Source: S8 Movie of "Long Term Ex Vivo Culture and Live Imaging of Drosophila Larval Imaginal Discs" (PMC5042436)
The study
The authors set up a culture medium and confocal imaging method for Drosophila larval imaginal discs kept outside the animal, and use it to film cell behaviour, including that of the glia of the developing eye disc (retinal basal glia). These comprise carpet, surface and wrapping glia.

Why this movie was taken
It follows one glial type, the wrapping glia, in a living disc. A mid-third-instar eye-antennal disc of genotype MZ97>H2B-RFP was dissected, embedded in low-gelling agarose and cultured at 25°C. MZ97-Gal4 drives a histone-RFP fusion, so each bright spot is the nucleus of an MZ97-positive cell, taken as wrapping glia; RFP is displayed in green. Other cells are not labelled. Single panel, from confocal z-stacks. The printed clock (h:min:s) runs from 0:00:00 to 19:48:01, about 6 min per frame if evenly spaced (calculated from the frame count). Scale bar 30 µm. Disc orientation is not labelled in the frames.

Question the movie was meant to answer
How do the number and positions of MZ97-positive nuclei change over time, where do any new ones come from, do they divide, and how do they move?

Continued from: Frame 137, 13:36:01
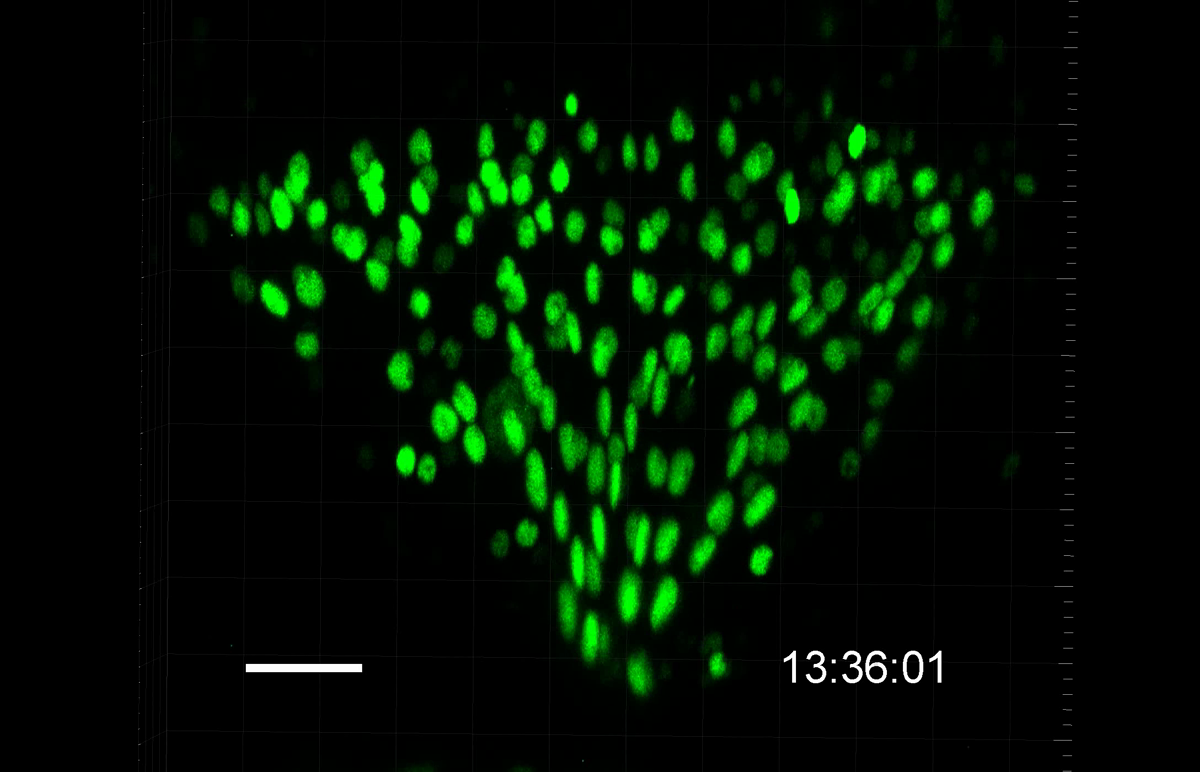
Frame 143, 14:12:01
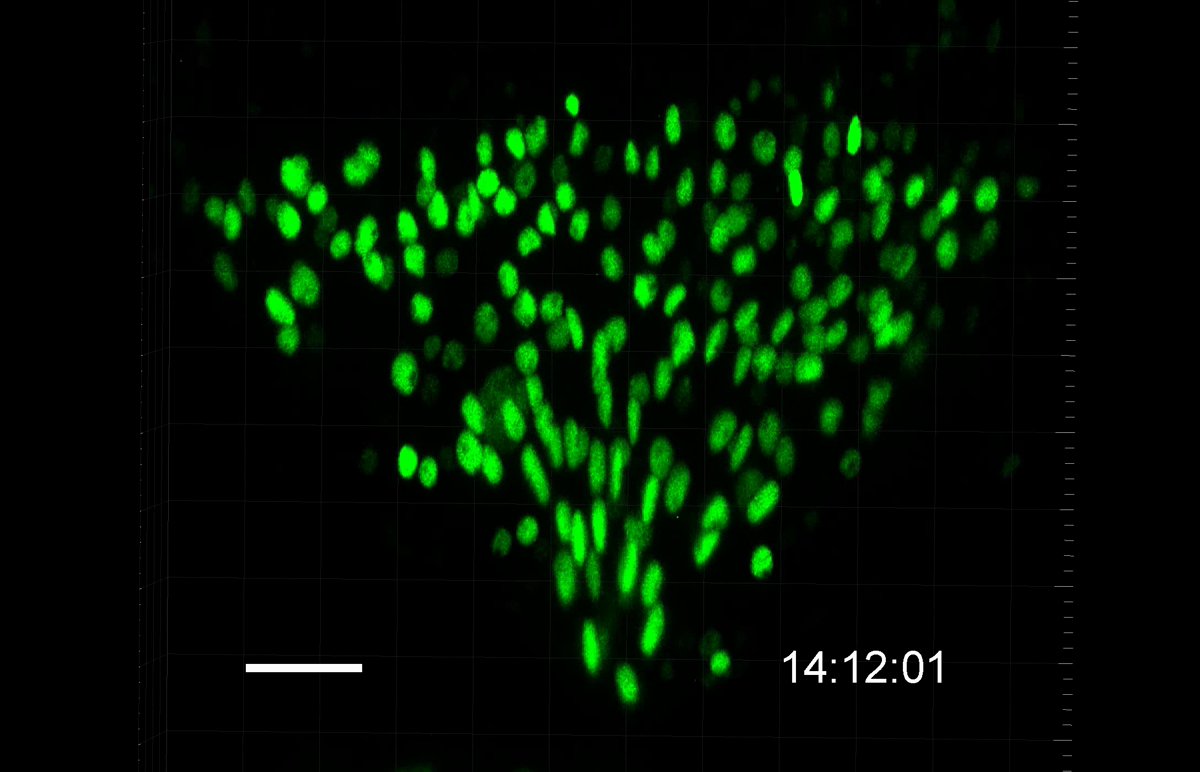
Wrapping glia keep shifting nuclei to and fro at a slowly rising population, now at least 155–160, so this interval is mostly rearrangement rather than recruitment. On the sparser flank, a trio outside the presumed stalk mouth moves inward and rearward, by up to about 10 µm, mostly before 14:00. A bright pair beside it hardly moves, so the shift is selective rather than tissue flow.

The oval nucleus crossing the large diffuse one slides rearward by 13:48, lines up with an elongated neighbour, then apparently returns by 14:00. The diffuse nucleus keeps its size and dim signal meanwhile, again supporting two separate, probably different, glia.

In the neck, one nucleus slips about 10 µm rearward by 13:54 and then partly retreats, while another moves about 8 µm forward. These reversals again suggest opposing motors acting within extended processes, though overlap makes identities uncertain.

Both compact bright nuclei become narrower but yield no daughters, so elongation or poor health is likelier than mitosis.

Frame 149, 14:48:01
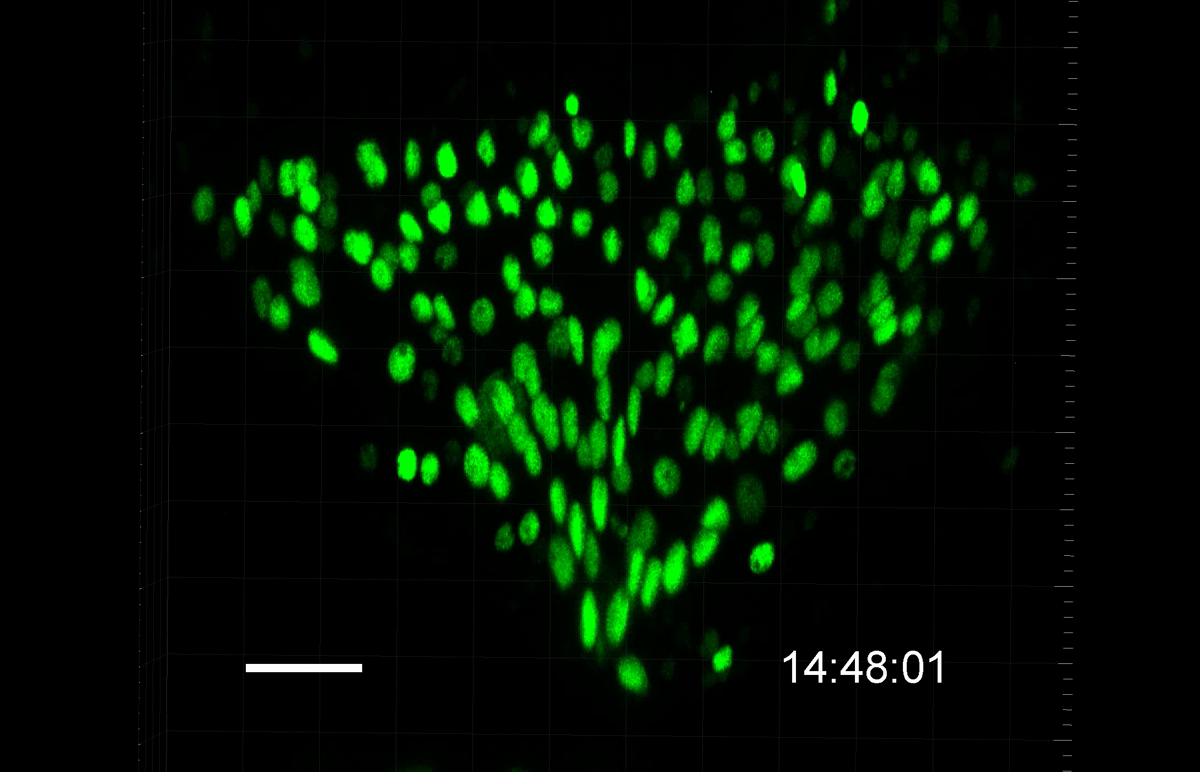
Wrapping glia now pass nuclei by one another in the neck, moving both toward and away from the presumed stalk. On the fuller-flank side, one elongated nucleus slides nearly 20 µm rearward, mostly by 14:30, and another apparently moves about 12 µm the same way. A nucleus from the rearmost group meanwhile appears to retreat 10–12 µm forward, although overlap could hide a swap. This leaves an oblique file along the funnel edge, built by rearrangement rather than net supply, and suggests independent transport in neighbouring processes or along separate axon bundles. The flanks likewise show nuclei moving inward on one side and outward on the other, by 10–15 µm.

Ahead of the fuller flank's front, MZ97-positive nuclei are now appearing in a file. One compact nucleus roughly doubles in brightness by 14:48 while advancing only about 3 µm, and another, farther ahead at the edge of the field, rises from almost nothing between 14:30 and 14:48 while moving only a few micrometres. No nucleus is seen travelling there from the main field, so these cells probably switch on the driver locally. They may be glia or another MZ97-positive cell type.

At least 160 nuclei can be separated. The compact bright nucleus behind this file becomes shorter and broader again without yielding daughters, so its earlier narrowing probably reflects deformation or rotation rather than progressive chromatin condensation.

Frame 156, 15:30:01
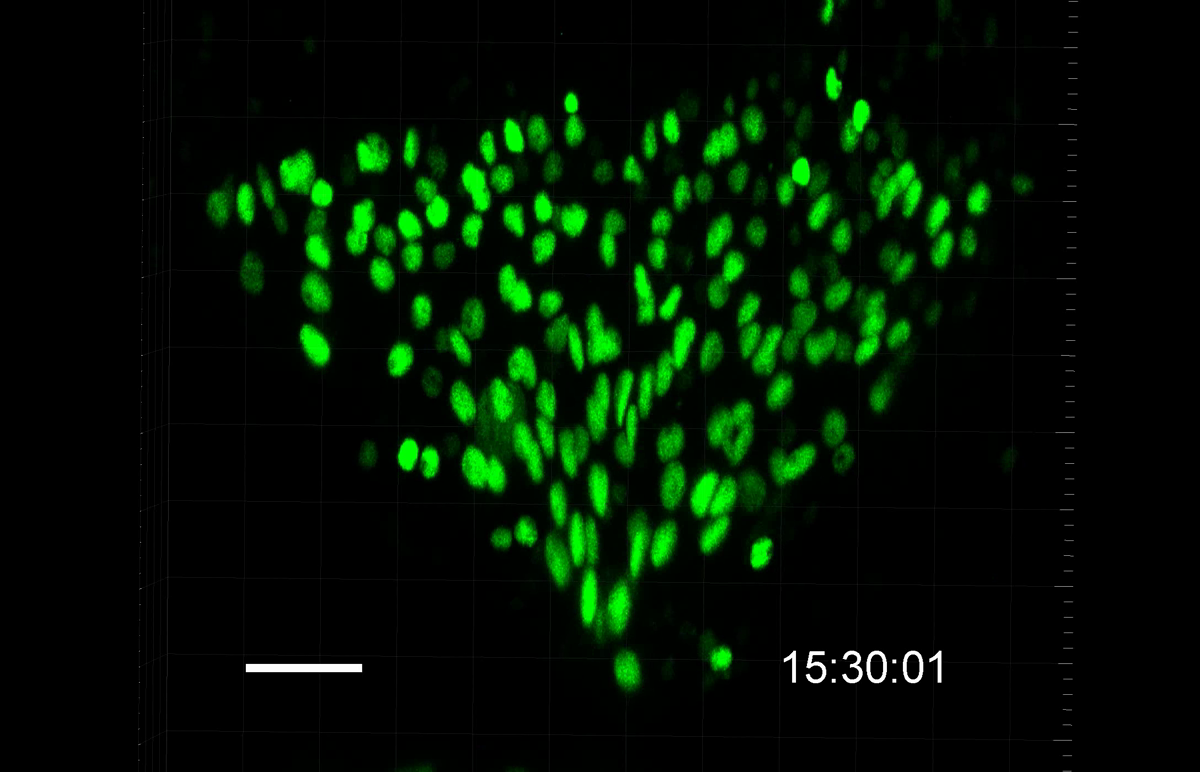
Wrapping glia of the fuller flank partly reverse the rearward traffic seen earlier. The oblique file along the funnel edge loosens as several of its nuclei slip roughly 5–10 µm forward, mostly late in the interval, while nuclei on the other side of the neck barely move. That file was therefore a transient arrangement, consistent with bidirectional transport in extended processes, although overlap blurs identities.

On the sparser flank, one nucleus travels about 12 µm inward and rearward to meet the corner nucleus by 15:24, then overlaps it, while its neighbour shifts about 7 µm forward. Neighbours again move independently.

A pair outside the presumed stalk mouth overlaps into one lobed body around 15:12 and separates again, so that doublet is an encounter, not a division. A ring-like cluster behind the fuller flank likewise forms as nuclei converge, probably by overlap.

At least 160 nuclei can be separated. Ahead of the fuller flank's front, the nucleus farthest forward keeps brightening with little movement, again favouring local reporter accumulation. The compact bright nucleus behind it remains single, and another near the front becomes rounder without dividing.

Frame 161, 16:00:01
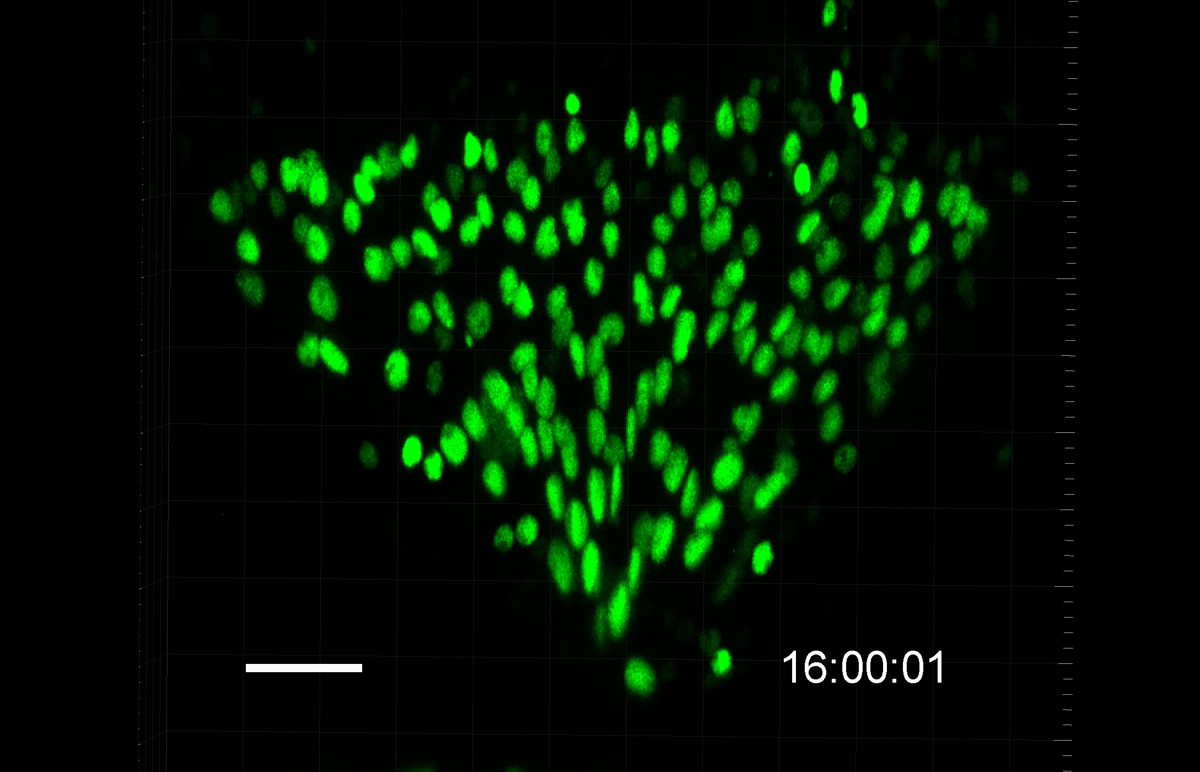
Wrapping glia are passing nuclei in opposite directions near the front, while one weakly MZ97-positive cell on the sparser flank appears to enter mitosis. A dim, rounded nucleus lies beside a similar dim neighbour until about 15:24 and is then hidden by a bright elongated nucleus sliding over it. When that nucleus moves aside at 15:42, condensed specks lie in its place; they gather into an irregular mass at 15:48 and a thin bar about 7 µm long at 15:54, like a metaphase plate seen edge-on. The bar carries about as much total signal as the dim nucleus did, as expected if its chromatin has simply condensed. Its dim neighbour persists throughout. At 16:00 only a bright dot is visible beside a larger nucleus, so daughters are not yet shown and fragmentation of a dying nucleus is not excluded. Because wrapping glia do not divide in other work but surface glia do (PMC7595039), this could be a precursor with low MZ97 activity.

One bright front nucleus moves about 9 µm forward, mostly by 15:42, as a neighbour apparently slips rearward past it. The doublet outside the presumed stalk mouth opens as one nucleus moves about 8 µm outward and forward. The overlapping corner nuclei also part, and the ring-like cluster on the fuller flank breaks up, supporting overlap over division there. The diffuse, probably carpet glial nucleus stays put as ovals line up across it. At least 165 nuclei can be separated.

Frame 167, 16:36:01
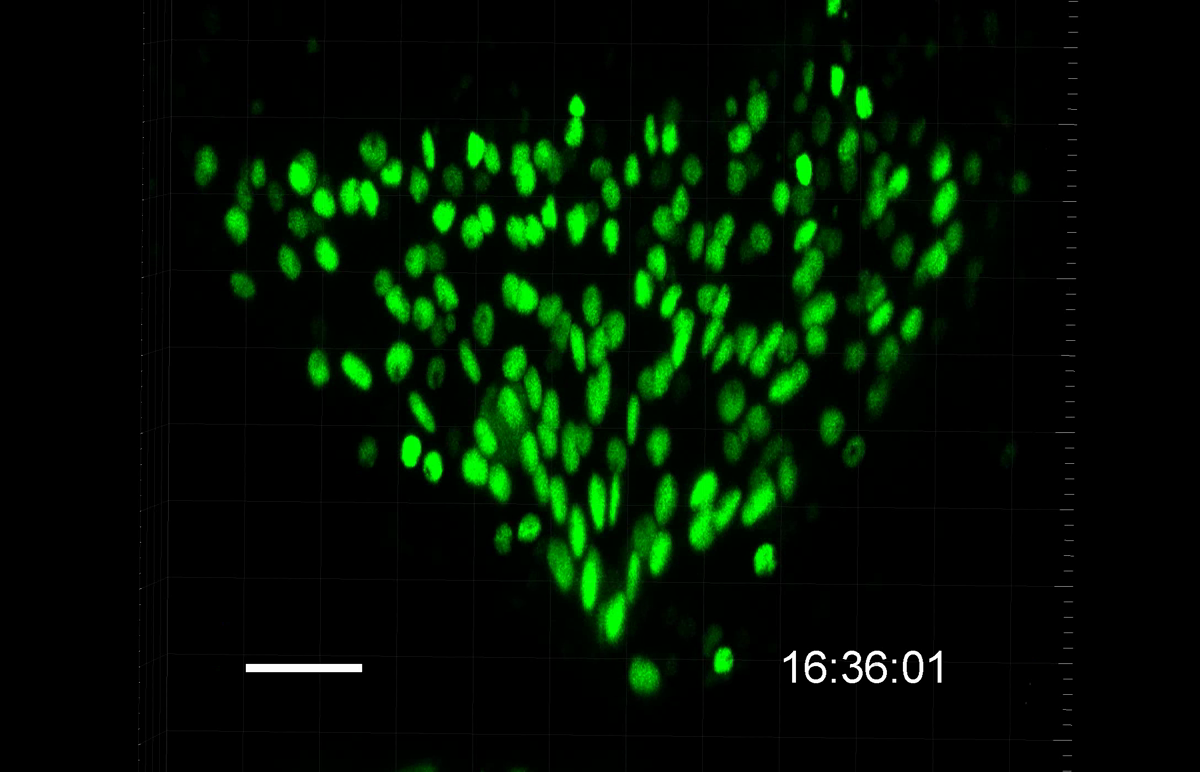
A weakly MZ97-positive cell on the sparser flank completes what is best read as a mitosis. After the bar at 15:54, two condensed bodies appear at 16:06 and lie as two small rounded nuclei about 6–7 µm apart from 16:12. Each carries roughly half the bar's total signal where it can be measured, and the isolated one slowly enlarges and dims while keeping its total, as a decondensing daughter nucleus should. The bright elongated neighbour is not the source: it jumps about 12 µm inward and rearward past the figure at 16:06 and remains intact. This dim cell may be a surface glial precursor just starting MZ97, since wrapping glia do not divide in other work (PMC7595039).

On the same flank, one rounded nucleus apparently travels about 40 µm inward and rearward, mostly after 16:12. It briefly overlaps a neighbour at 16:24–16:30, then emerges slender, again suggesting rapid pulling along a process or whole-cell migration.

Several nuclei on both flanks show dark centres, including one at the fuller flank's rear that has looked so since about 13:00. Histone exclusion from enlarged nucleoli or chromatin moving to the nuclear edge could explain this, perhaps reflecting culture stress. At least 170 nuclei can be separated, and another nucleus brightens almost in place in the file ahead of the fuller flank.

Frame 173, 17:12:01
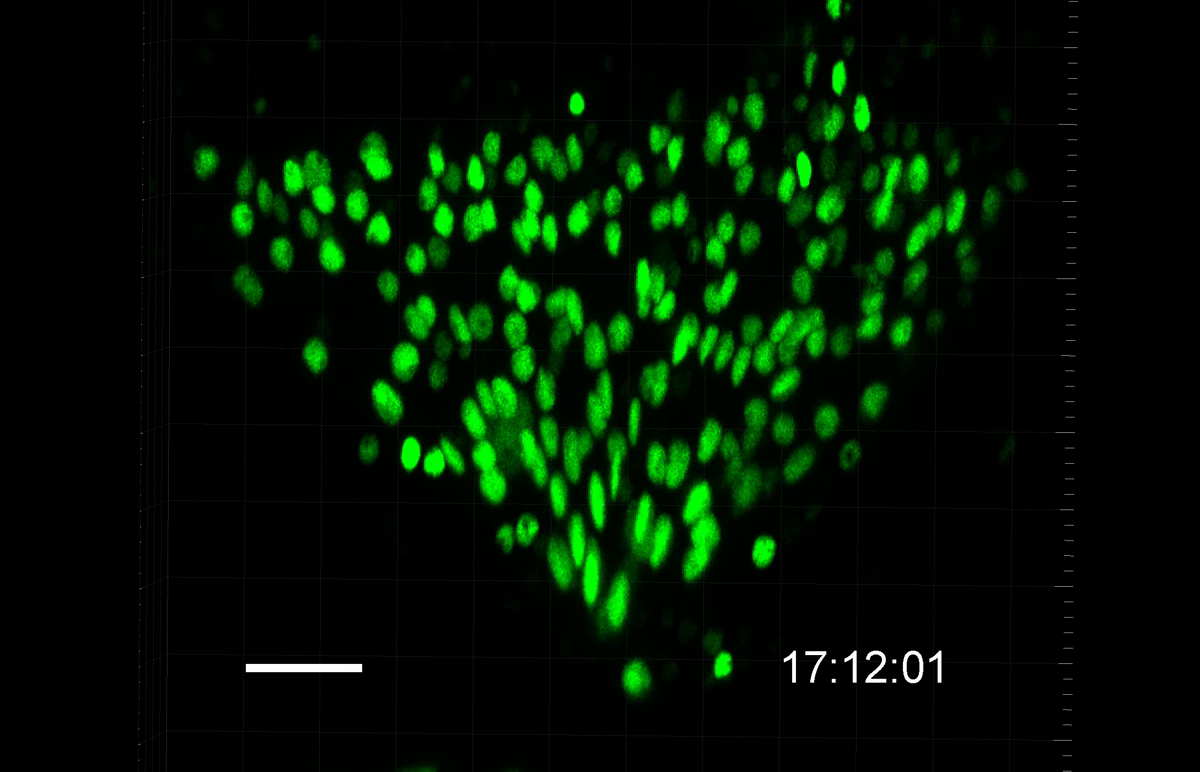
Wrapping glia of the sparser flank move nuclei toward the presumed stalk in short bursts separated by pauses. One slender nucleus, nearly still until 16:42, jumps about 11 µm inward and rearward within a single 6-minute step, then creeps a little and stops beside the bright pair, which barely moves. A second, beside the diffuse, probably carpet glial nucleus, waits until about 17:00 before moving roughly 9 µm. These staggered starts favour intermittent pulling, probably by motors within individual glial processes, over a tissue-wide contraction, though stepwise whole-cell migration would look similar.

Two nuclei next to the diffuse one merge into a single round body by 16:54 and reopen by 17:12 as a stacked pair, so they overlapped rather than divided.

One of the two small daughters from 16:12 is still visible at 16:48 between brighter neighbours and has grown from about 3 by 4 µm to about 4 by 5.5 µm, which supports a division; after that, overlap hides the pair. Several dark-centred nuclei persist and hardly move, consistent with a lasting chromatin change, perhaps in stressed cells. At least 170 nuclei can be separated, and the newest nucleus in the file ahead of the fuller flank keeps brightening.

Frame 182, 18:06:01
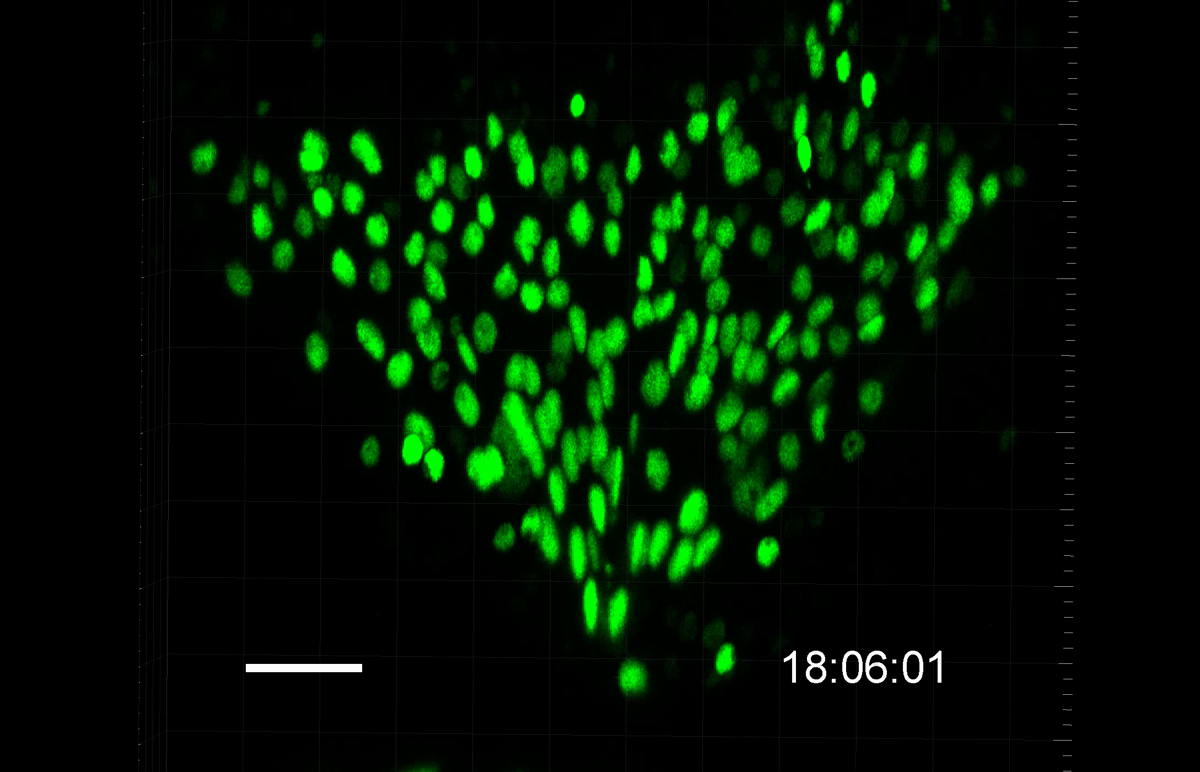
Wrapping glia of the sparser flank now pass nuclei in opposite directions past one another. The slender nucleus that stopped beside the bright pair at 17:12 was only pausing. It returns outward and forward, about 12 µm by 17:24, creeps, then meets a rounded nucleus at 17:48 and apparently emerges beyond it, about 35 µm from its start, though a swap is possible. A larger nucleus meanwhile moves about 10 µm rearward to take its place. This again favours reversible transport within separate processes over tissue flow.

On the fuller flank, one nucleus slides about 12 µm inward and rearward, mostly by 17:36, then holds. Near the front, another apparently passes the compact bright nucleus. Their brief doublet around 17:36 is therefore probably an encounter, not division. The file ahead of this front now holds about four bright nuclei, up from two.

A rounded, faint nucleus on the fuller flank, roughly opposite the diffuse one, could be the second carpet glial nucleus. It stays put but measures only about 9 by 12 µm, so an ordinary dim glial nucleus is equally likely. At least 175 nuclei can be separated, with no convincing mitosis in this interval.

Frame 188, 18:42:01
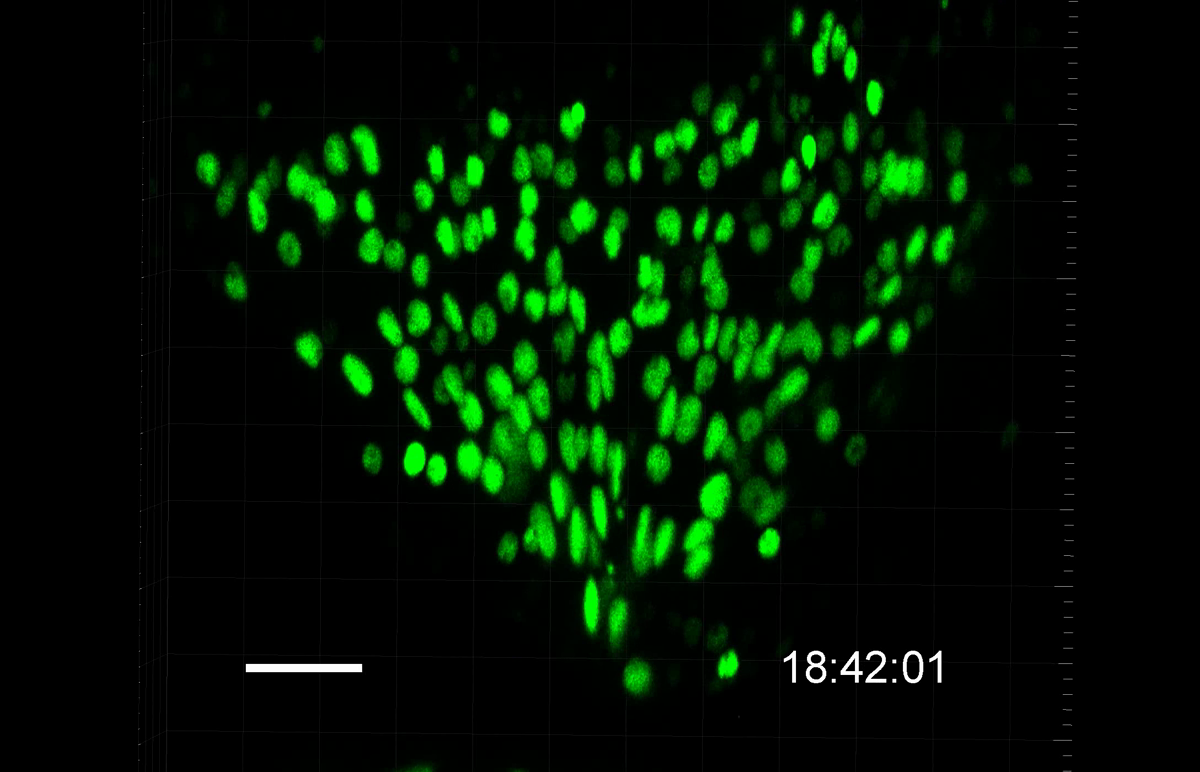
Wrapping glia of the sparser flank produce the clearest two-way nuclear exchange yet. A rounded nucleus that overlapped the bright pair travels about 20 µm outward and forward, mostly after 18:18, and becomes elongated. A slender nucleus ahead of it waits until about 18:24, then travels about 20 µm inward and rearward. They pass side by side between 18:30 and 18:36, while the bright pair and another close neighbour hardly move. The different starting times and opposite directions rule out tissue flow and fit independent pulling within adjacent processes, though the two whole cells could be migrating past each other.

Beside the diffuse, probably carpet glial nucleus, a lobed body opens by 18:12 into two nuclei that remain full-sized, so they probably overlapped rather than divided. The long bar across the diffuse nucleus also resolves into ordinary nuclei.

The compact nucleus at the front near the midline touches a dimmer neighbour from about 18:30 and overlaps it at 18:42. Their unequal brightness and shape favour an encounter over division. The file ahead of the fuller flank's front gathers into a cluster of about six bright nuclei, and at least 180 nuclei can be separated in all.

